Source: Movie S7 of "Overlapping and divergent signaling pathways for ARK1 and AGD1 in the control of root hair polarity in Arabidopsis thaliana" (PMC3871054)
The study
The authors study how Arabidopsis thaliana root hairs, which are tubular outgrowths of root epidermal cells that elongate at the tip, keep their shape and direction of growth. They compare mutants lacking ARK1, a kinesin with armadillo repeats, or AGD1, an ARF-GAP linked to membrane trafficking. Earlier work had found wavy or two-tipped root hairs and altered microtubules and actin in both mutants.

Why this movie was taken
It is one of three movies of the vacuolar membrane (wild type, ark1, agd1); this one is a living ark1 root hair. The plant expresses GFP-TIP, a GFP-tagged tonoplast intrinsic protein used to mark the vacuolar membrane (tonoplast), shown here in grey. Spinning-disc confocal, 63x water-immersion objective, single panel, optical sections 1 s apart for about 2 min; elapsed time is printed at top right. No scale bar in the frames. The genotype is taken from the caption, as the frames do not label it.

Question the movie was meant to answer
How is the vacuolar membrane arranged in an ark1 root hair, including near its tip, and does this change over time?

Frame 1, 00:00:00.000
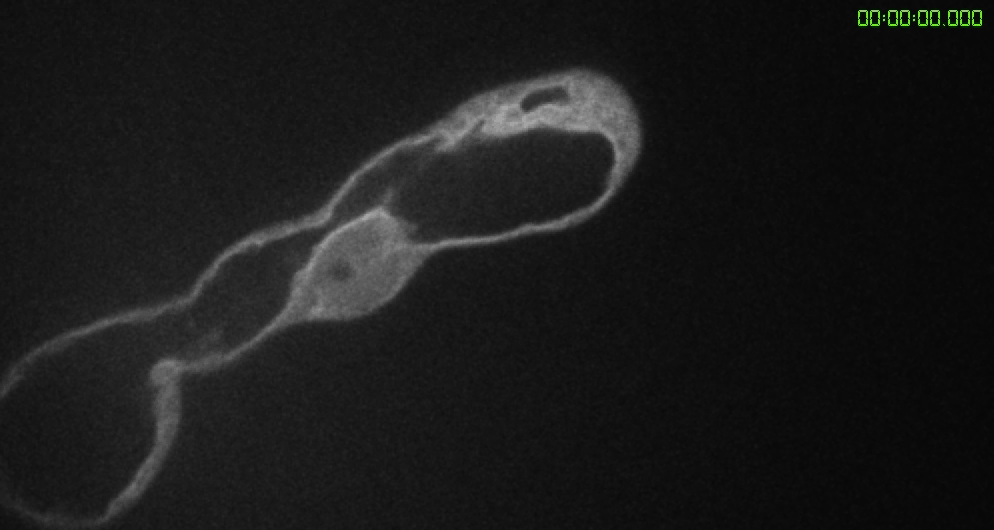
This root hair is a single tubular outgrowth of a root epidermal cell. In a growing wild-type hair, secretory vesicles deliver membrane and wall material to a cytoplasm-rich dome at the tip, and the large central vacuole usually stays behind it while supplying volume and turgor. Actin and microtubules help position the vacuole and nucleus and keep growth on course. The movie asks whether losing the kinesin ARK1 alters the vacuole's arrangement near the tip, and how that changes over two minutes.

In this ark1 hair the shank is wavy, a record of earlier shifts in growth direction or width. The vacuole, seen as a dark lumen, reaches far into the tip, leaving only a thin layer of cytoplasm along one side of the dome. The thicker cytoplasm lies lopsidedly along the opposite flank and holds a small elongated dark compartment, probably a small vacuole or a lobe of the main one. A spindle-shaped body farther back is probably the nucleus, its dark spot the nucleolus. The GFP signal fills this body and the cytoplasm instead of tracing only the tonoplast, so some of it may be soluble GFP, and vacuole shape is read mainly from the excluded lumen. One frame cannot show whether the hair is growing.

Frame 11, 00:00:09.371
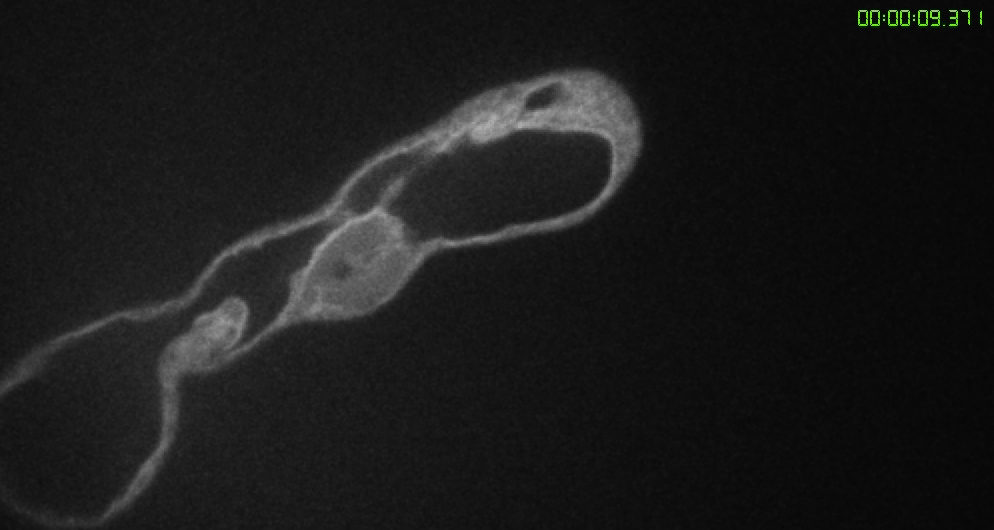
The cytoplasm is streaming along the shank and rearranging the tonoplast within seconds, while the cell's outline holds still. At the bend behind the nucleus, a small knob of cytoplasm extends steadily into the vacuole's lumen, becoming a rounded lobe that reaches more than half a nucleus length toward the nucleus. The cytoplasmic layer just behind it thins meanwhile, so material is probably flowing tipward and piling up at the bend, carried by myosins on actin bundles. The faint haze already ahead of the knob at the start means some of the lobe may instead have drifted into the optical section.

Next to the nucleus, a cytoplasmic strand toward the opposite flank becomes more continuous, partitioning the lumen in this plane, though the vacuole may still be connected above or below it. The small compartment near the tip shortens. The nucleus stays put and the dome does not measurably advance; the large vacuole still reaches into the tip.

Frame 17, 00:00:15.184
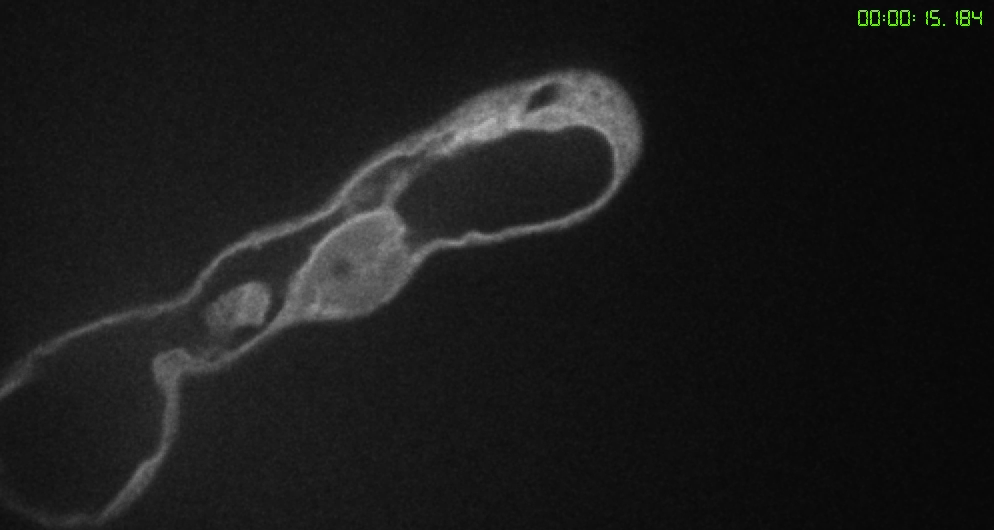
The cytoplasm keeps moving tipward through the vacuole, now as a discrete parcel. The lobe advances about a quarter of a nucleus length toward the nucleus while its neck thins and fades, until in this plane it lies detached from the bend within the vacuole's lumen. Its front keeps its rounded shape as it advances, which favours real transport over simple focal drift and corrects my earlier idea that material was piling up at the bend. The parcel is probably still joined to a cytoplasmic strand above or below the section, with myosin on actin moving it. The small dark spots inside it may be organelles or tiny vacuoles that exclude GFP.

As the neck clears, a new small knob swells at the bend, perhaps the next parcel arriving. Beside the nucleus, the strand is thicker and haze fills the pocket behind it, so cytoplasm is probably entering there too. The nucleus and dome hold still, and the vacuole still occupies the tip.

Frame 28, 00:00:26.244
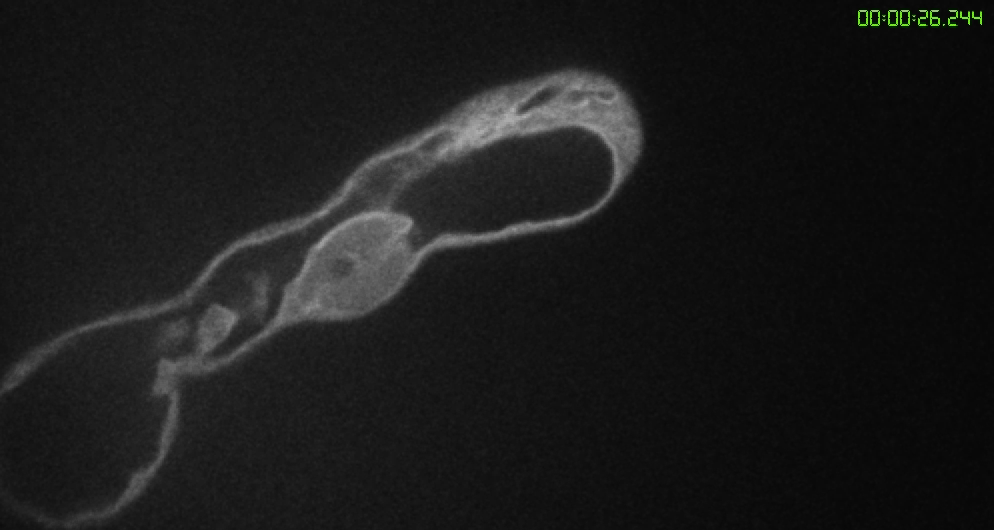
Cytoplasm keeps arriving at the bend in pulses. The knob there grows into a second lobe that extends toward the nucleus and briefly meets the first parcel. Meanwhile the first parcel stalls near the nucleus, shrinks and fades to a faint wisp, so it has probably left the optical section or thinned out. The second lobe is then left as a compact body touching the flank cytoplasm, with a hazier patch behind it. Their brief contact suggests that these are swellings of one wandering transvacuolar strand, moved by actin and myosin, rather than the separate parcels I described earlier.

In the tip cytoplasm, the small compartment becomes longer and narrower, reversing its earlier shortening, while small rimmed compartments appear nearer the apex. These are probably small vacuoles or tubular vacuole extensions, either reshaping or moving into the section. The strand beside the nucleus turns more diffuse. The large vacuole still fills most of the tip. The nucleus shows no clear displacement, and the dome's edge beside the vacuole has moved outward by only about half a percent of the hair's width since the start, at the limit of detection.

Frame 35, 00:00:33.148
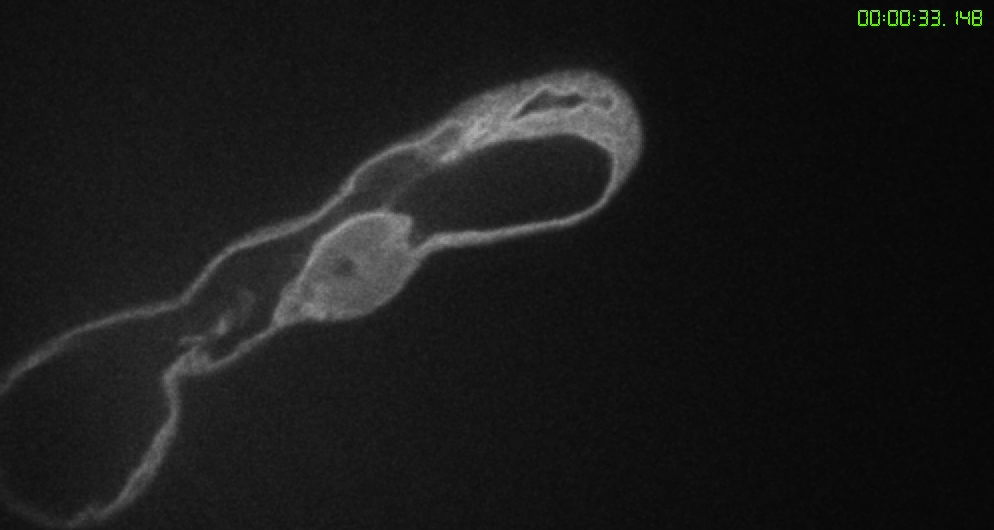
The tonoplast in the tip cytoplasm is remodelling, enlarging the vacuolar space close to the apex. The small compartment widens and lengthens over several seconds until, in this plane, it appears continuous with the rimmed compartments ahead of it, forming one irregular lumen. That strengthens the idea that they belong to one branching vacuolar network, joined by fusion or by a connection moving into the section. Meanwhile, the large vacuole's border facing this cytoplasm pulls back, thickening the layer between the two lumens; its profile is now roughly a sixth smaller than at the start, though it still reaches into the dome.

Behind the nucleus, the transvacuolar strand is thinning. The second lobe shrinks to a small spot, while the knob at the bend stretches tipward and then breaks up into wisps, leaving only a thin cytoplasmic layer at the bend. The older wisp drifts to the nucleus's rear and disappears, so some cytoplasm may be joining the perinuclear pool, probably by actin–myosin transport, though focal loss is possible.

The dome is not at rest. Beside the large vacuole its edge has moved outward by nearly 1% of the hair's width since the start, while the opposite flank has not, so the tip is probably expanding very slowly toward one side.

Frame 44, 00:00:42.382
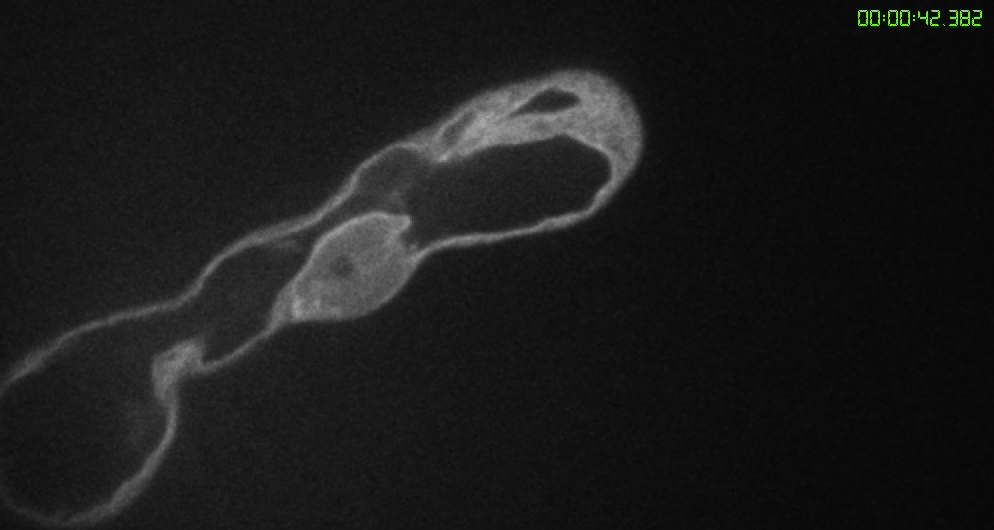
Cytoplasm reaches the bend in another pulse as the previous one disperses. The last wisps fade, and a faint patch left in the lumen drifts tipward and across to the opposite flank, where it merges with the cortical layer beside the nucleus. This suggests that the transvacuolar strand swings through the vacuole and delivers cytoplasm to more than the perinuclear pool I proposed earlier. At the bend, a thin spur briefly points toward the nucleus and a small spot appears ahead of it, but both soon vanish. A broad knob then swells at the rootward side of the bend within a few seconds, probably fed by actin–myosin flow from the shank. Bright puncta also collect in the cytoplasm at the nucleus's rear and persist there; they may be folded tonoplast or clustered GFP-TIP.

Near the apex, the vacuolar lumen simplifies from an irregular, branched shape to a short wedge as its forward extension disappears, while a narrow compartment farther back opens. The tubules are therefore retracting, closing or leaving the section, and their link to the apical lumen was temporary in this plane. The large vacuole still occupies the tip, but its border keeps withdrawing. The dome's edge beside it has crept outward by a little over 1% of the hair's width since the start.

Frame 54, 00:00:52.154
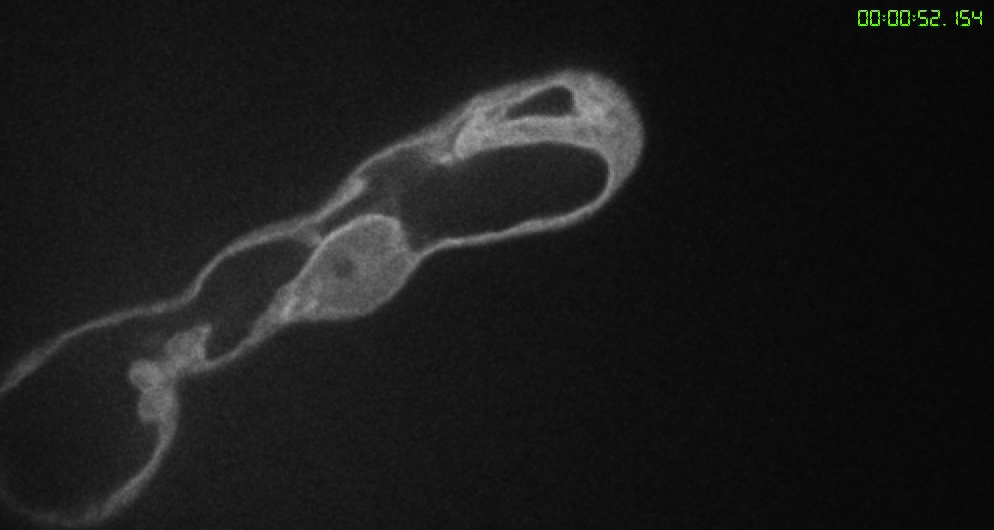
Cytoplasm is accumulating at the bend faster than it leaves. The knob lengthens rootward along the flank while a small spot surfaces in the vacuole lumen beside its rootward end and joins it within about a second. The combined mass broadens, then resolves into an angular tipward part and two rounded rootward lobes. Since that spot arises from an earlier haze, a transvacuolar strand probably feeds the bend as well as the cortical flow I proposed, although it may partly be moving into the section.

Beside the nucleus, the opposite cortical layer thickens and, in the last few seconds, extends a strand that meets the nuclear shoulder, again partitioning the vacuole in this plane. Such strands usually carry actin, so it may offer a new route for cytoplasm, and perhaps a tether. The notch at the nucleus's tipward end smooths out.

Near the apex, the wedge-shaped lumen widens into a triangle, while the narrow compartment behind it is squeezed to a curved slit running back to the rear border of the cap. The large vacuole's border loses its angular corners and stays in the tip. The dome's slow, one-sided creep continues, reaching about 1.5% of the hair's width since the start.

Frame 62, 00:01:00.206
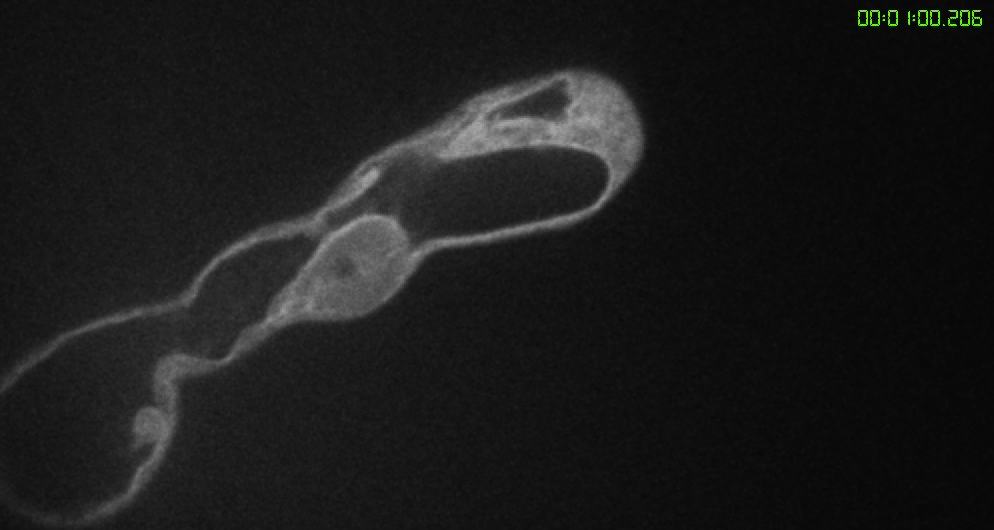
The cytoplasm at the bend is now moving mainly rootward, so the accumulation is clearing. Its lobes merge within about a second and stretch along the flank. The tipward part then thins to a spur and vanishes, leaving a smooth cortical layer, while the rootward part rounds into a compact body that slides farther from the nucleus. Traffic here therefore runs both ways, not just tipward as my early notes implied, probably by myosins on actin bundles of differing orientation. The rounded body could also be a vacuolar bulb, a fold of tonoplast enclosing cytoplasm, as described in other Arabidopsis cells (PMC4411111). Faint haze around the vanishing spur means some material may also have left the section.

Beside the nucleus, the new strand quickly shortens to a small knob with only marginal contact at the nuclear shoulder, which weakens the idea of a lasting tether. Farther tipward, a finger of cytoplasm extends slightly into the vacuole.

Near the apex, a small compartment opens just behind the triangular lumen and then joins it as the septum between them disappears, lengthening the lumen rootward. Fusion, or a connection entering the section, would explain this. The large vacuole remains in the tip with a receding border. The nucleus shows little displacement, while the dome's one-sided creep totals just under 2% of the hair's width.

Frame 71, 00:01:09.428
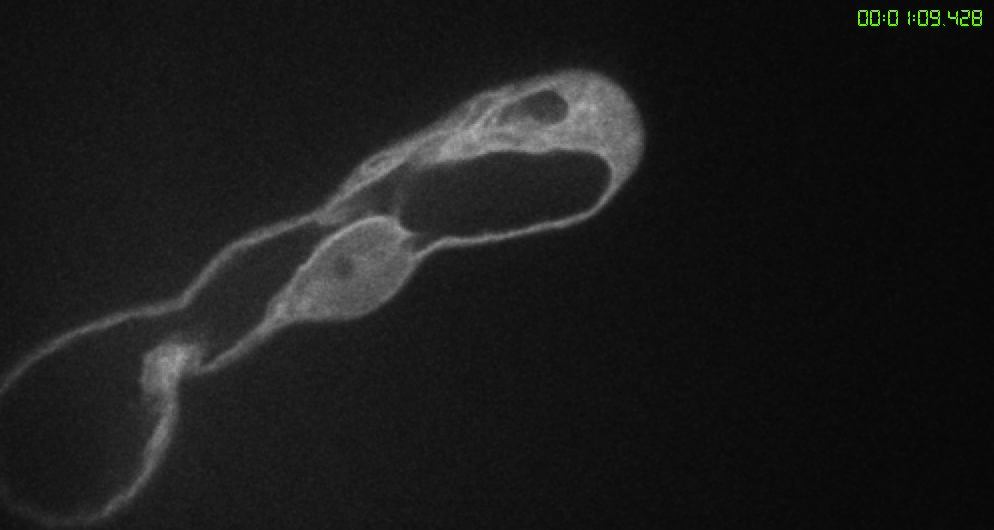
Cytoplasm is refilling the bend, so last interval's clearing was only one phase of a repeating cycle. The compact body first slides farther rootward, then shrinks to a faint spot off the flank and disappears, probably leaving the section or dispersing. From about 01:03 the bend thickens again: a knob and a brighter patch just rootward of it swell and merge into a dense mass. The lost body does not visibly return, so the new material probably comes from cortical actin–myosin flow or a strand outside this plane.

At the nucleus's tipward shoulder a small point forms, and a faint strand or sheet now runs from there to the opposite cytoplasm, bounding the tip vacuole in this plane. The nearby cortical knob, which briefly encloses a small lumen, flattens away.

Near the apex, the triangular lumen shortens and rounds into an oval, as its rootward extension retracts or leaves focus. The large vacuole still occupies the tip, without nuclear or dome advance.

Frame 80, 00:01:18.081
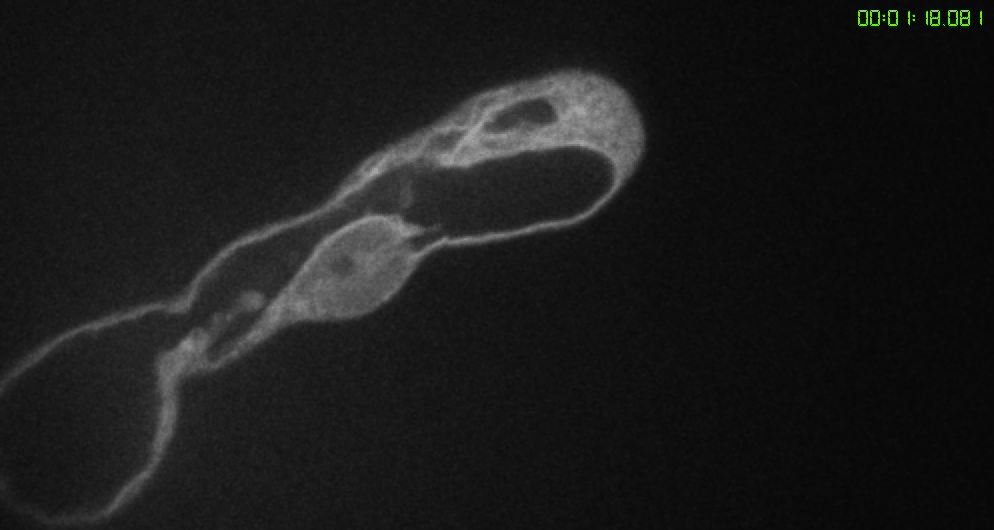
The dense cytoplasm at the bend discharges tipward, repeating the opening pulse and suggesting that the bend is a recurrent launch point for flow into the vacuole. The mass draws into a finger with a rounded head that advances about half a nucleus length, while the material behind it thins. By about 01:17 the neck breaks up in this plane, leaving a head trailed by small beads. That pattern favours one thin transvacuolar strand whose cytoplasm gathers into swellings, probably moved by actin–myosin, although parts of the strand may simply leave the section.

The nucleus's tipward end sends a pointed process into the tip vacuole, running close above the near flank, and a faint thread surfaces just ahead of it. This is probably another cytoplasmic strand or sheet forming, with a narrow wedge of vacuole left between it and the flank. The faint sheet that had bounded the tip vacuole from the nuclear shoulder shrinks to an isolated patch and the haze beside it clears, so that partition is broken in this plane.

Near the apex, the oval lumen lengthens rootward again, showing reversible tonoplast remodelling, and a small compartment opens behind it. The large vacuole remains in the tip, its profile now about a third smaller than at the start. The dome's one-sided creep totals about 2% of the hair's width.

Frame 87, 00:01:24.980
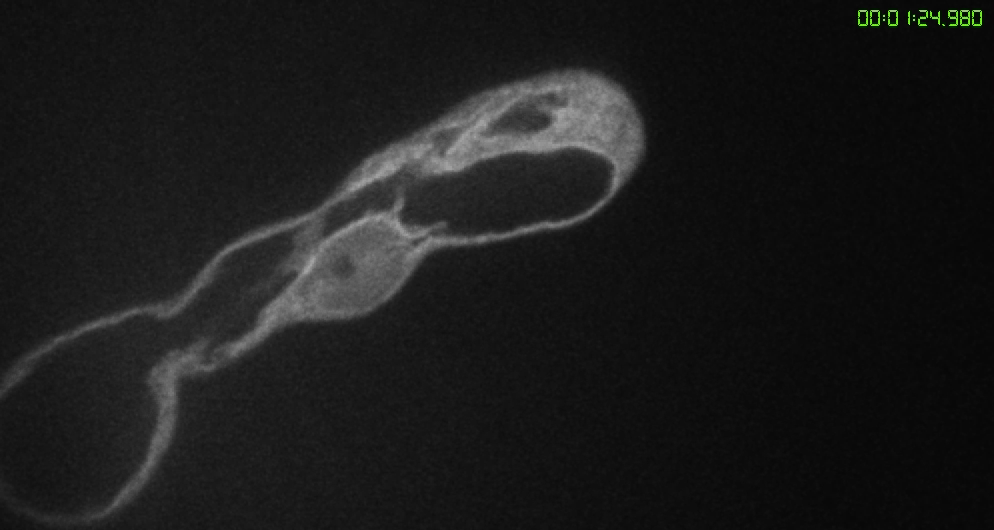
The tipward pulse now crosses the vacuole beside the nucleus. The rounded head reaches the nucleus's rear flank within about two seconds, loses its compact shape, and continues tipward as a diffuse patch. By about 01:23 it spans much of the gap to the opposite cortical layer, and it ends as a hazy bridge. This repeats the earlier delivery to that side, supporting a strand that swings through the vacuole, probably driven by actin–myosin, although part of it lies out of focus. The trailing beads blur into faint haze, and the bend's tipward finger is gone, leaving a shorter, angular mass.

At the nucleus's tipward end, the pointed process and the thread ahead of it join into one thin, curved strand within about two seconds. The near flank rises to meet its base, enclosing a sliver of vacuole against the nucleus. At the shoulder, the isolated patch sharpens into a strand rooted on the nucleus and pointing toward the opposite cytoplasm, so that partition is partly re-forming, though a gap remains in this plane.

Near the apex, the oval lumen becomes irregular and gains a narrow forward branch, again suggesting a tubular network. The large vacuole stays in the tip, without visible nuclear or dome advance in these seven seconds.

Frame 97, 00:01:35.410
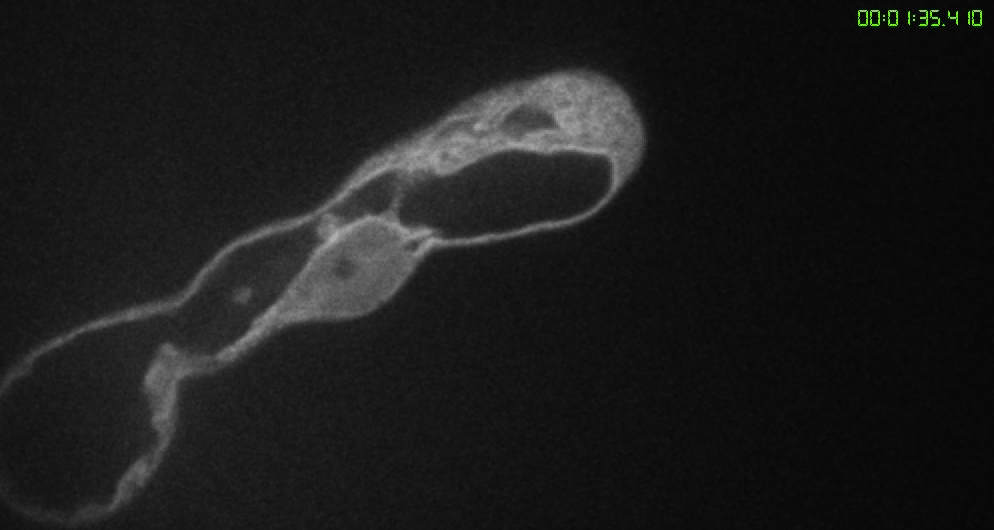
The bend launches another tipward pulse while the previous delivery consolidates beside the nucleus. The hazy bridge condenses over several seconds into a compact knob between the nucleus's rear flank and the opposite cortical layer, and the lumen behind it clears. That cytoplasm has probably been gathered into these two layers, though some may have left focus. At the bend, a rounded knob swells by about 01:30, draws out into a finger within about two seconds, then separates in this plane as a small body in mid-lumen. It is probably another swelling of the actin–myosin-driven transvacuolar strand. The bend refills immediately as the cortical layer rootward of it becomes lumpy, favouring supply from the shank.

The strand at the nuclear shoulder now faintly reaches the opposite cytoplasm, so that partition has re-formed in this plane. At the nucleus's tipward end, the thin strand shortens and thickens while the enclosed sliver of vacuole persists below it.

Near the apex, the forward branch first swells into a rounded compartment, almost as wide as the lumen behind it, by about 01:28. It then dims and disappears over the next few seconds, leaving the lumen compact, with small rimmed compartments behind it. The branch has collapsed or left the section. The cap's rear part thickens as the large vacuole's border there recedes. The large vacuole remains in the tip.

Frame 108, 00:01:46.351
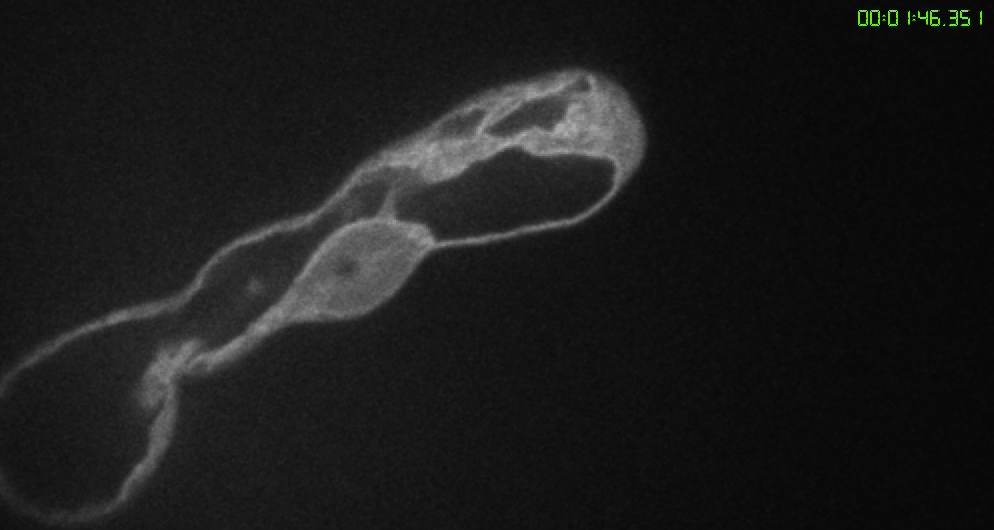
The vacuole in the tip cytoplasm is expanding again. The compact lumen lengthens over the interval and sends a narrow forward extension almost to the apical cortex, while a second compartment opens behind it across a thin septum, probably two closely apposed tonoplasts. The large vacuole's facing border becomes scalloped, so both sides of the intervening cytoplasm are being reshaped, or new parts of a branched network are entering the section.

Farther back, the mid-lumen body drifts slightly tipward and fades as a diffuse patch forms at the nucleus's rear flank, then spreads tipward into haze. The earlier knob there shrinks and vanishes by about 01:41, so its consolidation was brief. A new spot condenses in mid-lumen, consistent with repeated swellings on one actin–myosin-driven strand.

At the bend, cytoplasm thickens and frays into short lobes while the rootward lumps smooth out, supporting supply from the shank. The partition at the nuclear shoulder persists and its base broadens. At the nucleus's tipward end, the strand settles onto the flank and the enclosed sliver of vacuole closes, leaving a solid wedge of cytoplasm ahead of the nucleus.

The nucleolus now lies slightly tipward of its starting place, so the nucleus has probably begun to creep forward. The dome's one-sided creep totals almost 3% of the hair's width.

